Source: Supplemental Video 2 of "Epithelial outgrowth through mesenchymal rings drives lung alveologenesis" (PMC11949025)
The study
The authors film living precision-cut lung slices from neonatal mice for days with scanned oblique-plane illumination (a light-sheet method), to follow how cells behave while alveoli form.

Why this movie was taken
It belongs to the basic description of untreated slices. The caption gives only a number; from the text and colours it is most likely an mT/mG;Sftpc-CreERT2 slice cut at postnatal day 5, after tamoxifen on days 3 and 4. Green is membrane GFP in Sftpc-traced cells (alveolar type 2 cells and any descendants); magenta is membrane tdTomato in all unrecombined cells. Single panel, 3D rendering with a reference grid; the viewpoint changes, and the last frame is nearly black. Thin outlines are drawn around one group of green cells; their meaning is not stated. The scale bar reads 10 µm in the first frame. A small colour bar marked Time reads 1:59:59.999 there; it is unclear whether this is a clock. Comparable recordings ran up to 72 h; the frame interval is not given.

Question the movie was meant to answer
Do the green cells change position, shape or grouping over time, and how does the timing compare between cells and areas?

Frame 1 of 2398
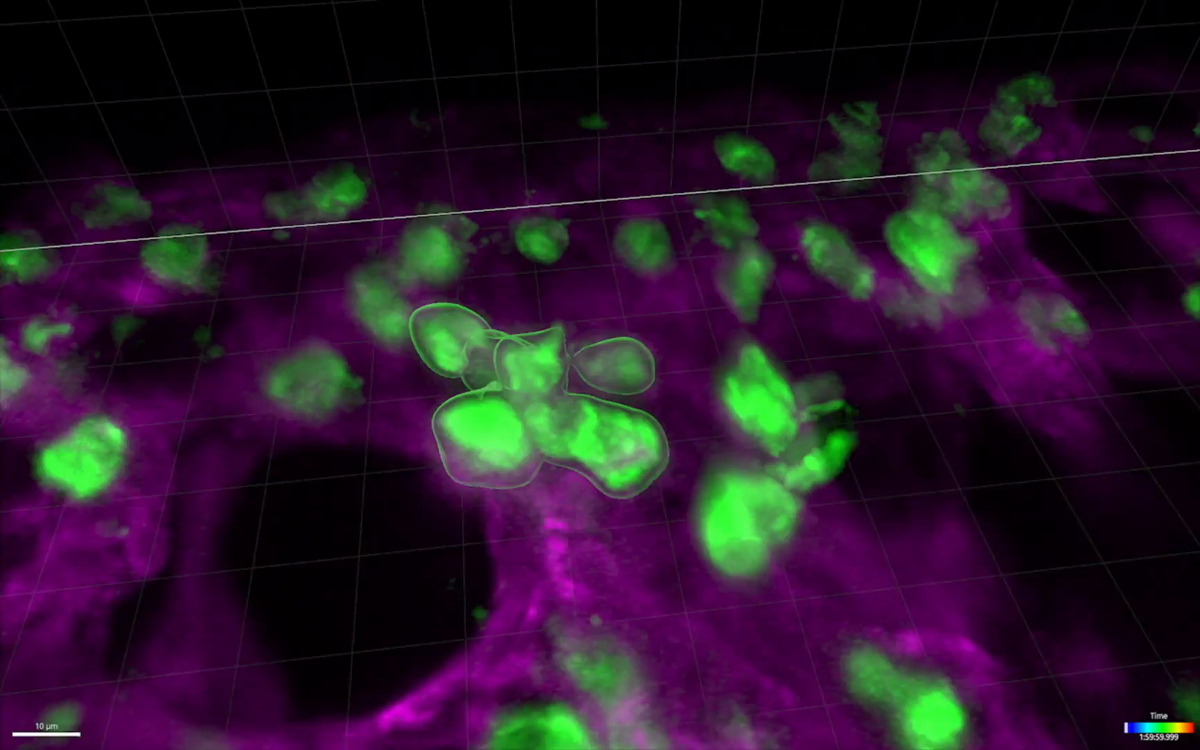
This is neonatal mouse lung in the middle of alveologenesis, when ridges called septa grow into wide airspaces and divide them into alveoli. The walls combine flat type 1 cells for gas exchange, cuboidal type 2 (AT2) cells that secrete surfactant and act as progenitors, capillary endothelium, and fibroblasts that help raise the septa. If the slice is as inferred, brief tamoxifen switched Sftpc-expressing cells from membrane tdTomato to membrane GFP, a permanent mark that their descendants inherit. GFP therefore reports lineage, not current AT2 identity. Filming asks whether these epithelial cells stay fixed in the wall or move, change shape and regroup as it is remodelled.

At the start, most traced cells are compact, rounded or oval, and roughly 10 µm across, as expected for AT2 cells; none is clearly spread into a thin type 1-like sheet. They sit singly or in small groups within tdTomato-labelled tissue, which encloses a label-free space, probably an airspace. The outlined group, about five or six cells, gathers where a strand of wall beside that space meets the broader tissue. Some members touch while one lies slightly apart, so the cluster could be assembling, separating or simply stable. One frame cannot show whether its members are sisters or neighbours. A few ragged, dim profiles elsewhere may be deeper cells or damaged ones.

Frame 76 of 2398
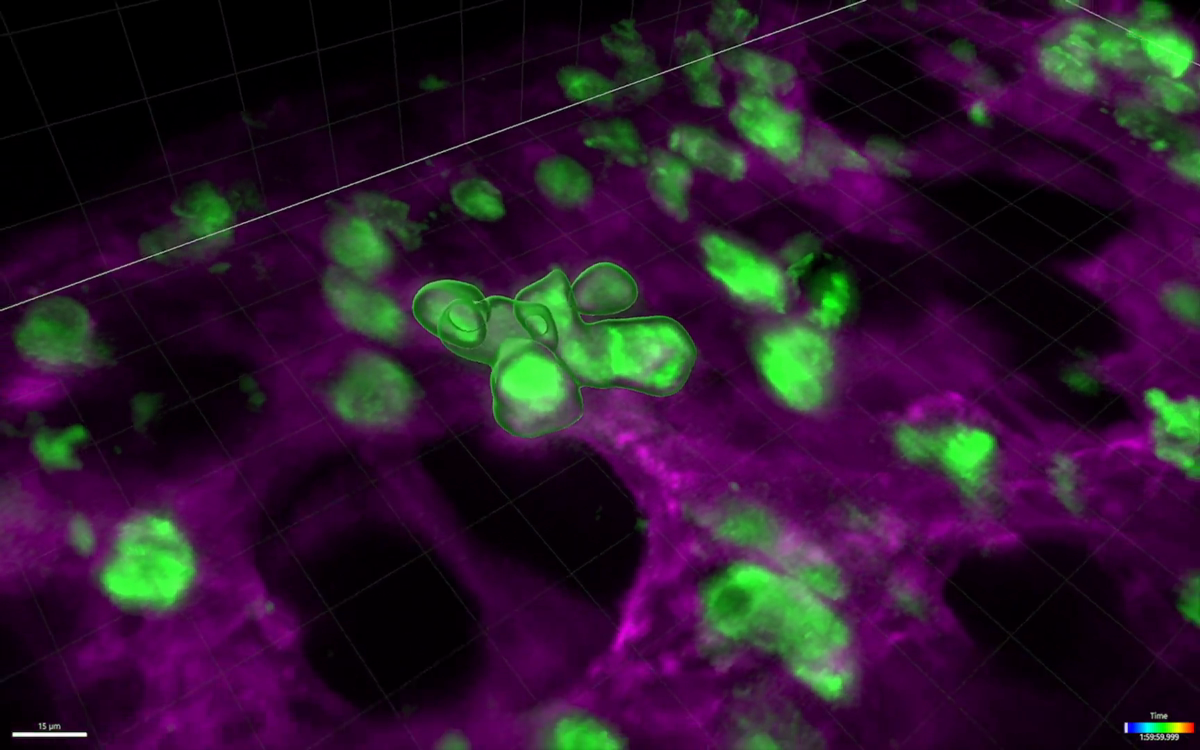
The tissue shows no resolvable change here. The traced cells keep their individual shapes and brightness, and near and far cells shift past one another smoothly as the viewpoint turns, while the time readout stays at 1:59:59.999. The apparent rearrangement within the outlined group is therefore parallax, not migration.

The new angle does clarify the anatomy. A thin tdTomato-labelled strand crosses what looked like one airspace, so that space is at least partly divided, probably by a septum or alveolar wall lying deeper; nothing shows it growing. The outlined cells sit at the rim of this space, where AT2 cells would be expected to reach air, and the outline now looks like a computed surface wrapped around them. Most members appear joined and one remains slightly apart, but a shared surface does not prove membrane contact. Near the airspace wall, an elongated traced profile has a round, GFP-poor hollow, possibly a nucleus or vacuole bounded by labelled membrane.

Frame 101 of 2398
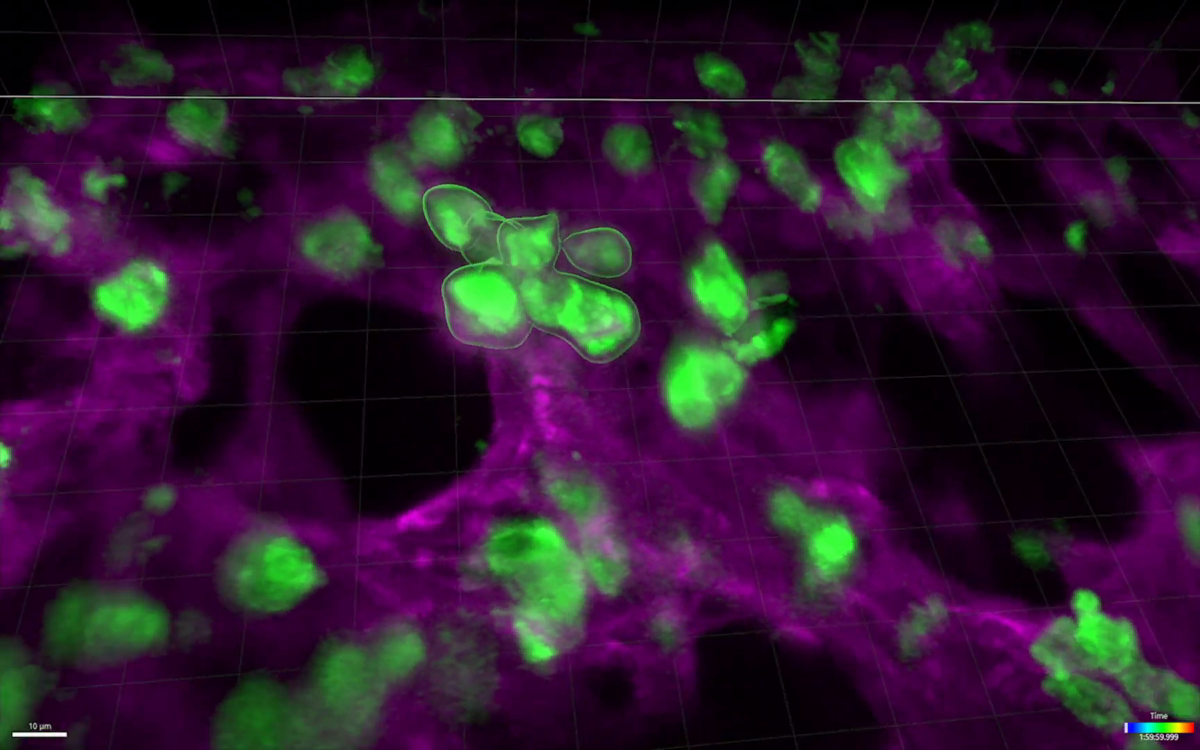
The epithelium is still in the same state. No traced cell visibly divides, spreads or migrates, and the whole scene turns smoothly with the grid at an unchanged time readout. The divided airspace has not closed on one side; its far compartment narrows only because the partition is now seen more obliquely.

This angle separates the outlined cells better. One remains apart from the rest, and the elongated member is pinched in the middle, so it may be two abutting cells, though a recent division cannot be inferred. The group sits at the top of a tdTomato-rich wall bordering the airspace. Bright strands along this wall are probably stacked membranes of capillary, fibroblast and type 1 cells, which this label cannot tell apart. Next to the group, beside two compact traced cells, a ragged GFP profile has a dim interior and thin extensions. It could be a spreading cell or a damaged one, and only its later behaviour could decide.

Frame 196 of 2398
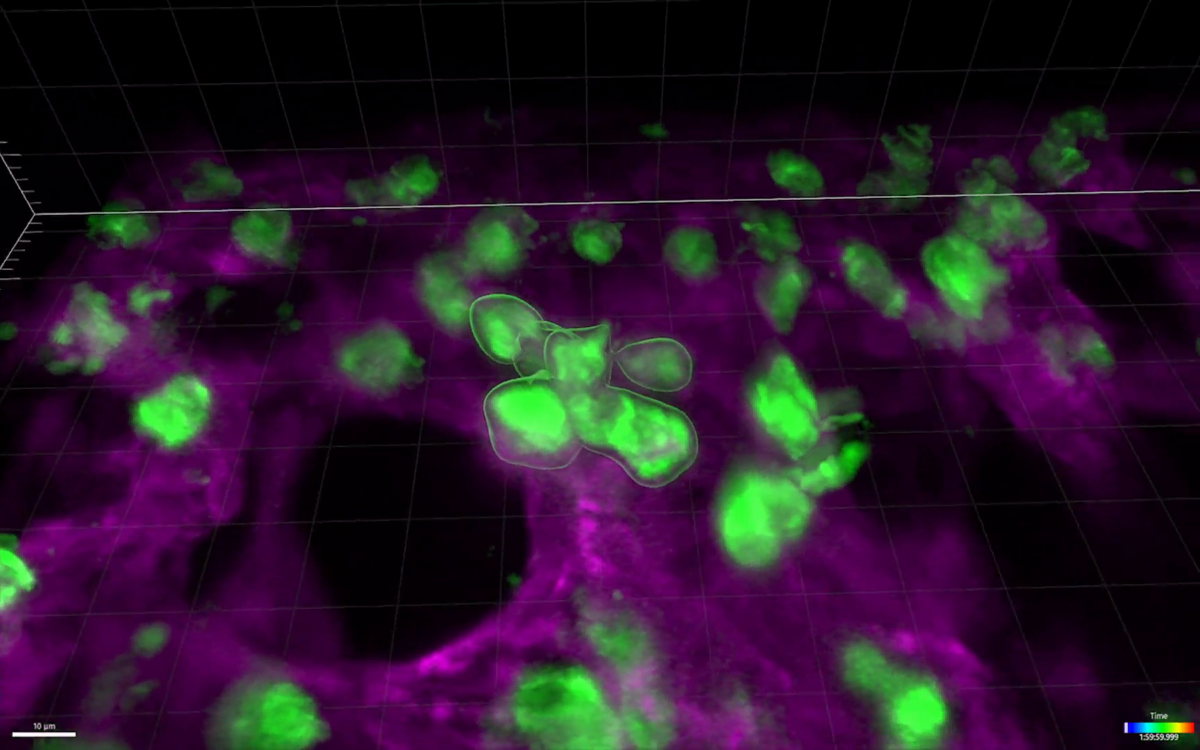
The epithelium has still not changed: the viewpoint tilts and swings back with the time readout fixed, and the traced cells return to almost the same arrangement. The shape changes along the way therefore come from perspective, not from motility or wall remodelling.

The face-on view does revise the anatomy. The airspace beside the outlined group becomes one rounded opening and the apparent partition merges into its rim, so the strand I called a septum is more likely a deeper side wall of the same space. The outlined cells sit on tdTomato-labelled tissue beside that opening. Their outlying member appears to meet the group from some angles and stand apart from others, leaving contact unresolved.

The neighbouring ragged profile also separates into a beaded extension beside the lower compact cell and a thin spur by the upper one, so it need not be a single hollow cell. These could be processes, thin spread cells or membrane fragments.

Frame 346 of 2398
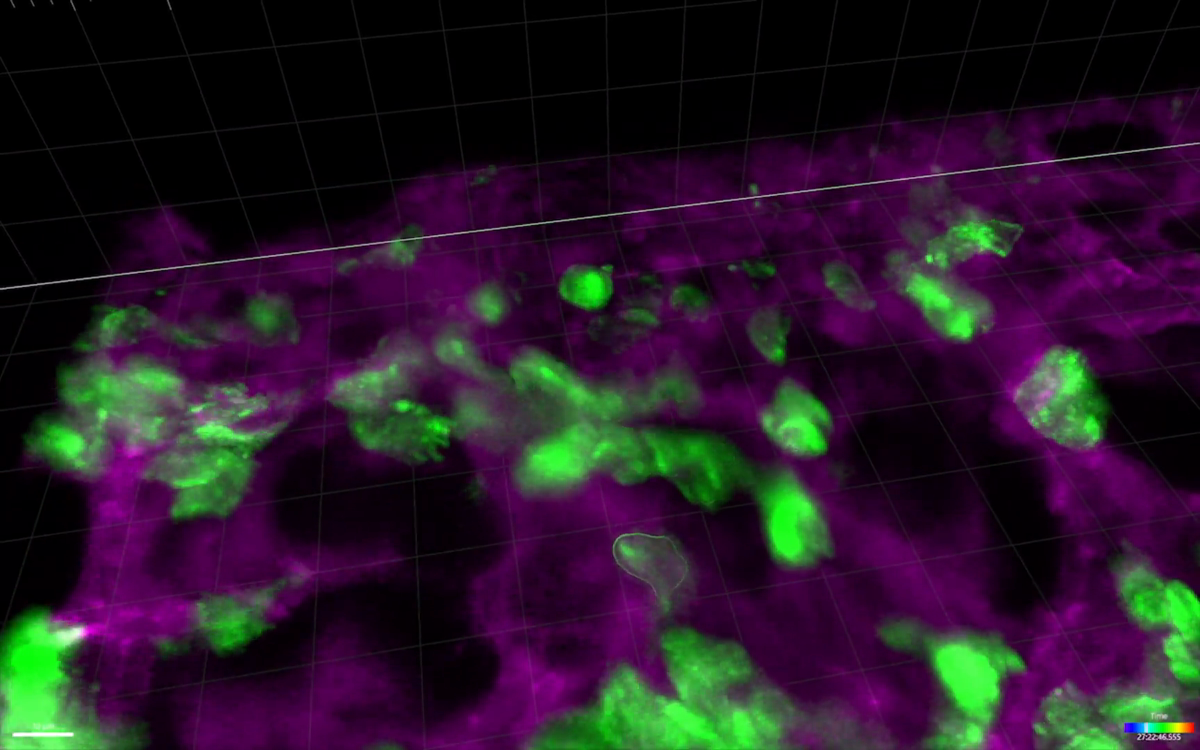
The epithelium is now reorganising: the time readout proves to be a running clock, and about 25 hours have passed. The outlined group stays recognisable for most of that time, though a narrow waist forms within its elongated member. Its outlying member stays rounded and separate until about 25 h, when it joins the group's surface, and the cells end as a curved, nearly continuous chain reaching the neighbouring compact pair. This looks like shape change and regrouping in place, probably combining cell spreading with deformation of the wall; no division is visible.

A dim outlined cell appears below the group from about 4 h. Its outline starts as a thin tongue from the brightest member along a tdTomato-rich strand and is free by about 9 h. However, hardly any GFP fills the tongue, and the dim cell's own GFP rises in place, so it more likely moved in from depth than split off. The ragged spurs beside the pair disappear, favouring transient processes or debris over a stable cell. Elsewhere, formerly compact traced cells look broader and streaked, compatible with spreading or damage.

The airspace now shows two openings with a tdTomato-labelled strand between them. That fits septal remodelling, but tissue drift bringing a deeper wall into view remains possible, since the viewpoint also tilted early on.

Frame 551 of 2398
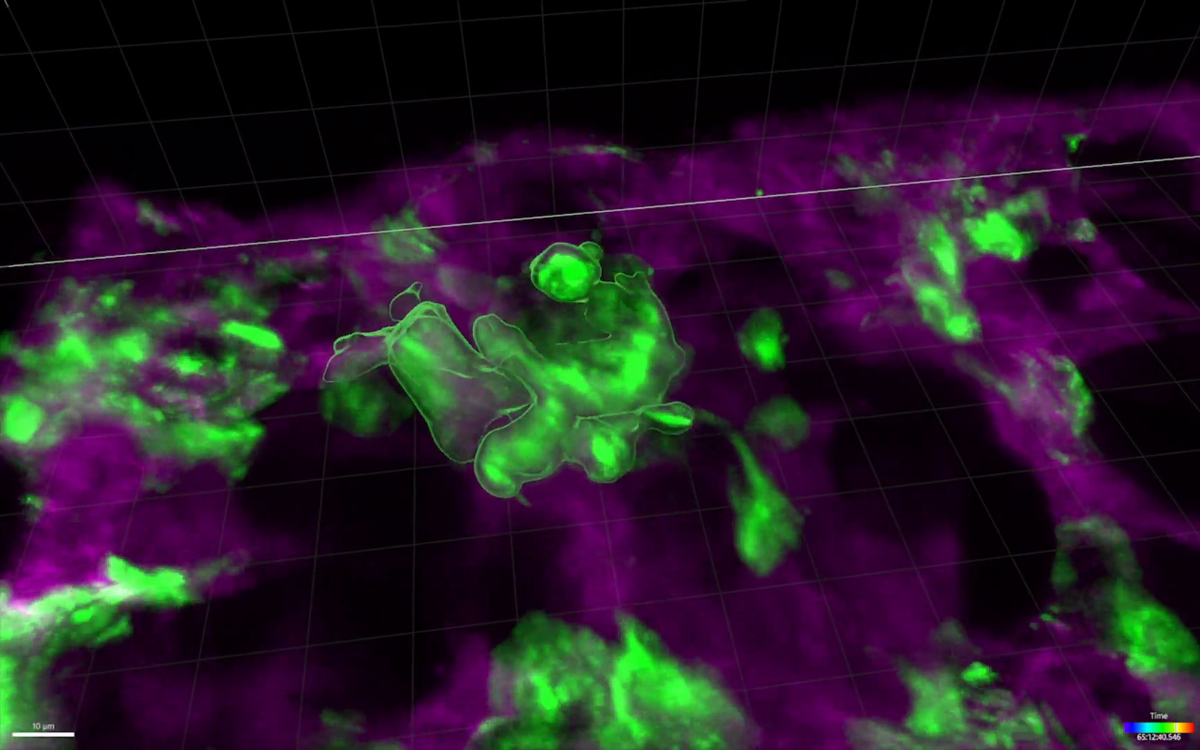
Over about 38 more hours the traced epithelium keeps reorganising, and the outlined group changes from a chain into a broad, branched cluster. Most of this happens by about 46 h: one side flattens into a thin, dim sheet with tdTomato-labelled tissue visible through it, while the other builds a curved lobe. Thinning suggests type 1-like spreading, but shape alone cannot establish fate, and changes in which cells are outlined exaggerate the growth.

The chain I described is not stable. Its link to the lower neighbouring cell fades, and that cell becomes teardrop-shaped. Only in the last 1.5 h does it gain a thin process, which reaches roughly 15 µm further to touch the group. That is much faster than the 1.3 µm/h extension of one cell measured in similar slices (PMC6414680), so it could be a quick protrusion or a process turning into view. The dim cell below shrinks and vanishes between about 46 and 53 h, by death, movement out of view or absorption into the wall.

Timing differs locally. Along a distant septum, a compact traced cell flattens gradually from about 38 h into a thin, streaked sheet along the wall, the clearest type 1-like change so far. Its bright neighbour lengthens mainly after 53 h, while the rounded cell above the outlined group barely moves. The streaked patch becomes more fragmented, making damage there more plausible.

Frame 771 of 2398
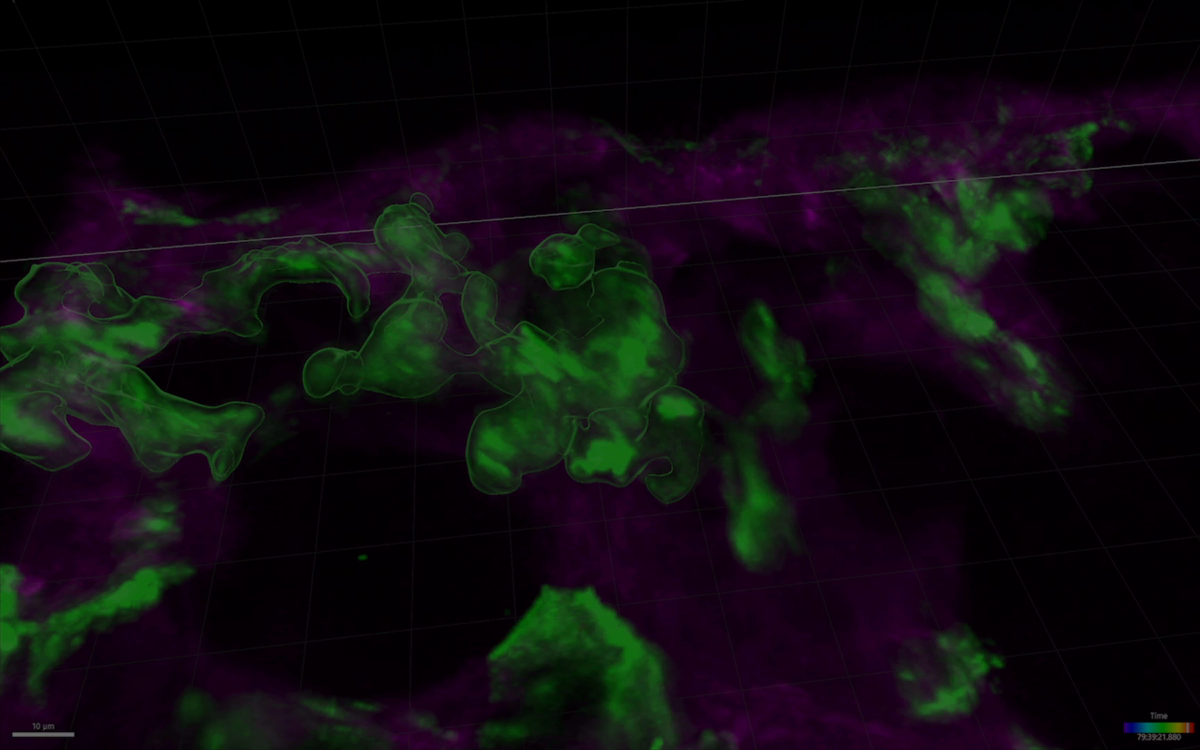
Over about 15 more hours the traced epithelium shifts from thin spreading back to thicker lobes. The outlined group's sheet first reaches up to a neighbouring knob, then gathers into a compact, brighter lobe ending in a bulb, joined to the main cluster only by a narrow bridge. Its type 1-like spreading was therefore not stable; cell retraction, folding or turning edge-on as the wall deforms could each explain this. The small tip on the opposite side swells into a curled lobe. The distant septal sheet, by contrast, stays thin and streaked, so flattening is not lost everywhere.

The streaked patch I leaned toward calling damaged now resolves into smooth, branching arms, one arching around a label-free space, which favours living, reorganising cells. It is newly outlined, so the outlines add cells rather than record growth.

Beside the group, the small upper cells lengthen and align toward the teardrop cell, whose process shortens to a faint neck. The rounded cell above keeps its place; it blurs and dims from about 73 h, then is sharp again by the end, more like a shift in depth than loss of the cell. No division is evident. The clock then stops at 79:39, and the final dimming is a video fade, not loss of GFP.

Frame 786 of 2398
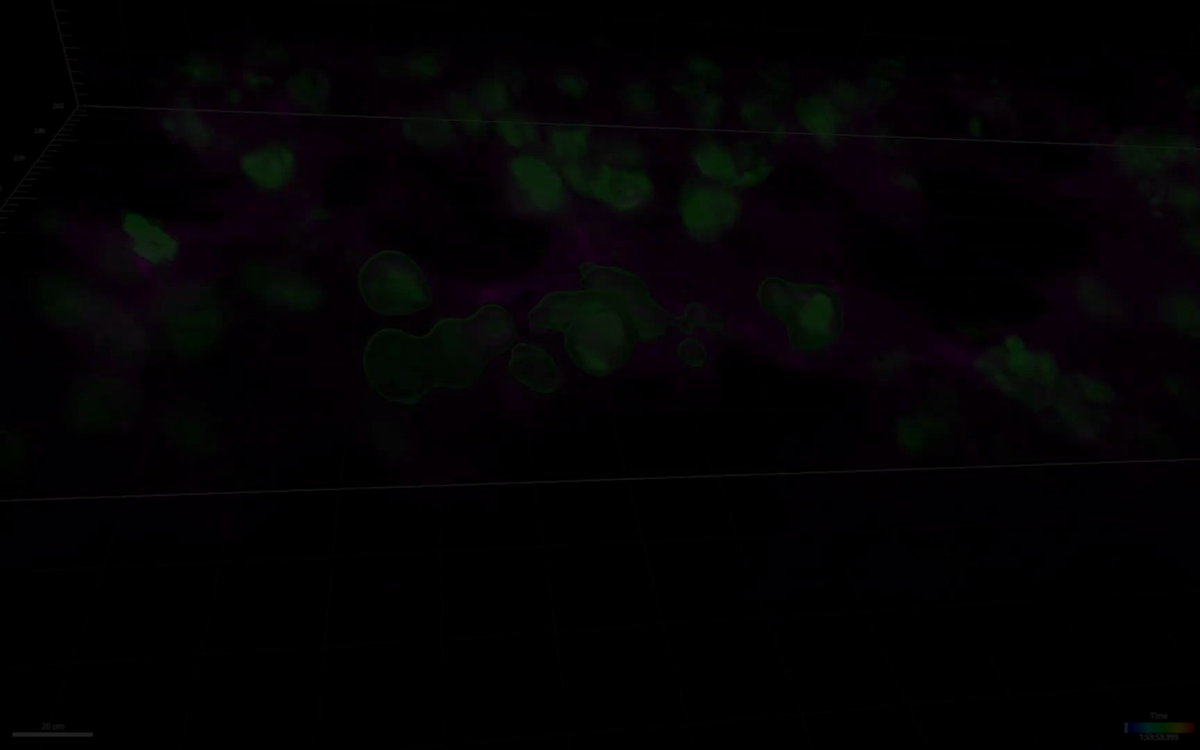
The traced epithelium is now seen back at its starting state, because the movie returns to the beginning of the same recording with a wider view and a different outlined set. The lobes of the last note have not retracted: the clock is near 2 h, the scale bar reads 20 µm, and the first group, its compact neighbours and the rounded airspace below them reappear behind the new set. Apparent differences from the first clip's opening therefore come from viewpoint.

Many GFP-traced cells sit singly or in small clumps along tdTomato-labelled walls between dark, probable airspaces. Most are compact, roughly 10–20 µm across allowing for perspective, as expected for AT2 cells early after labelling.

The outlined set lines the opposite side of that airspace from the first group and is already mixed. It includes a lone round cell, a lobed body that is probably two or three abutting cells, and a rounded cell with a broader, dimmer skirt. That last cell is the profile with the GFP-poor hollow seen in the first clip, so the skirt could be early spreading or an overlapping neighbour. The smallest outlined pieces look too small for whole cells and may be processes, fragments or partly captured cells. No movement or division can be judged yet.

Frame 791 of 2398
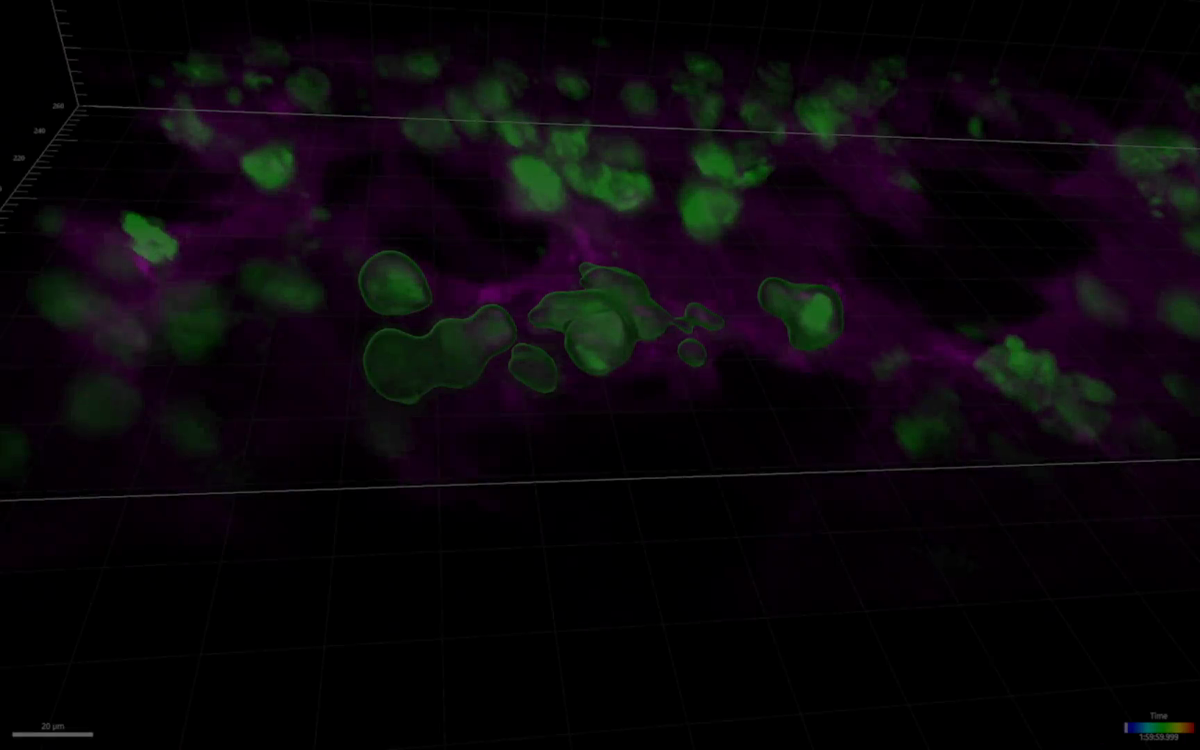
The traced epithelium has not changed: every outlined cell keeps its shape and position, and the clock, now readable, still shows 1:59:59.999. The rising GFP and tdTomato signals are the clip fading in, not new reporter expression.

The clearer view does refine the starting state. The skirt around the rounded cell tapers to a narrow thread that reaches the nearest small outlined pieces, so those are more likely part of a thin process than loose fragments, although the separate round piece still shows no link. If the thread is real membrane, at least one traced cell already extends along the wall while its neighbours stay compact. Thin overlapping cells would look similar. The outlined cell farther along the wall has a bright rounded part within a dimmer, two-lobed outline, which could be two overlapping cells or one cell thicker at one end. Neither shape establishes type 1 differentiation or recent division.

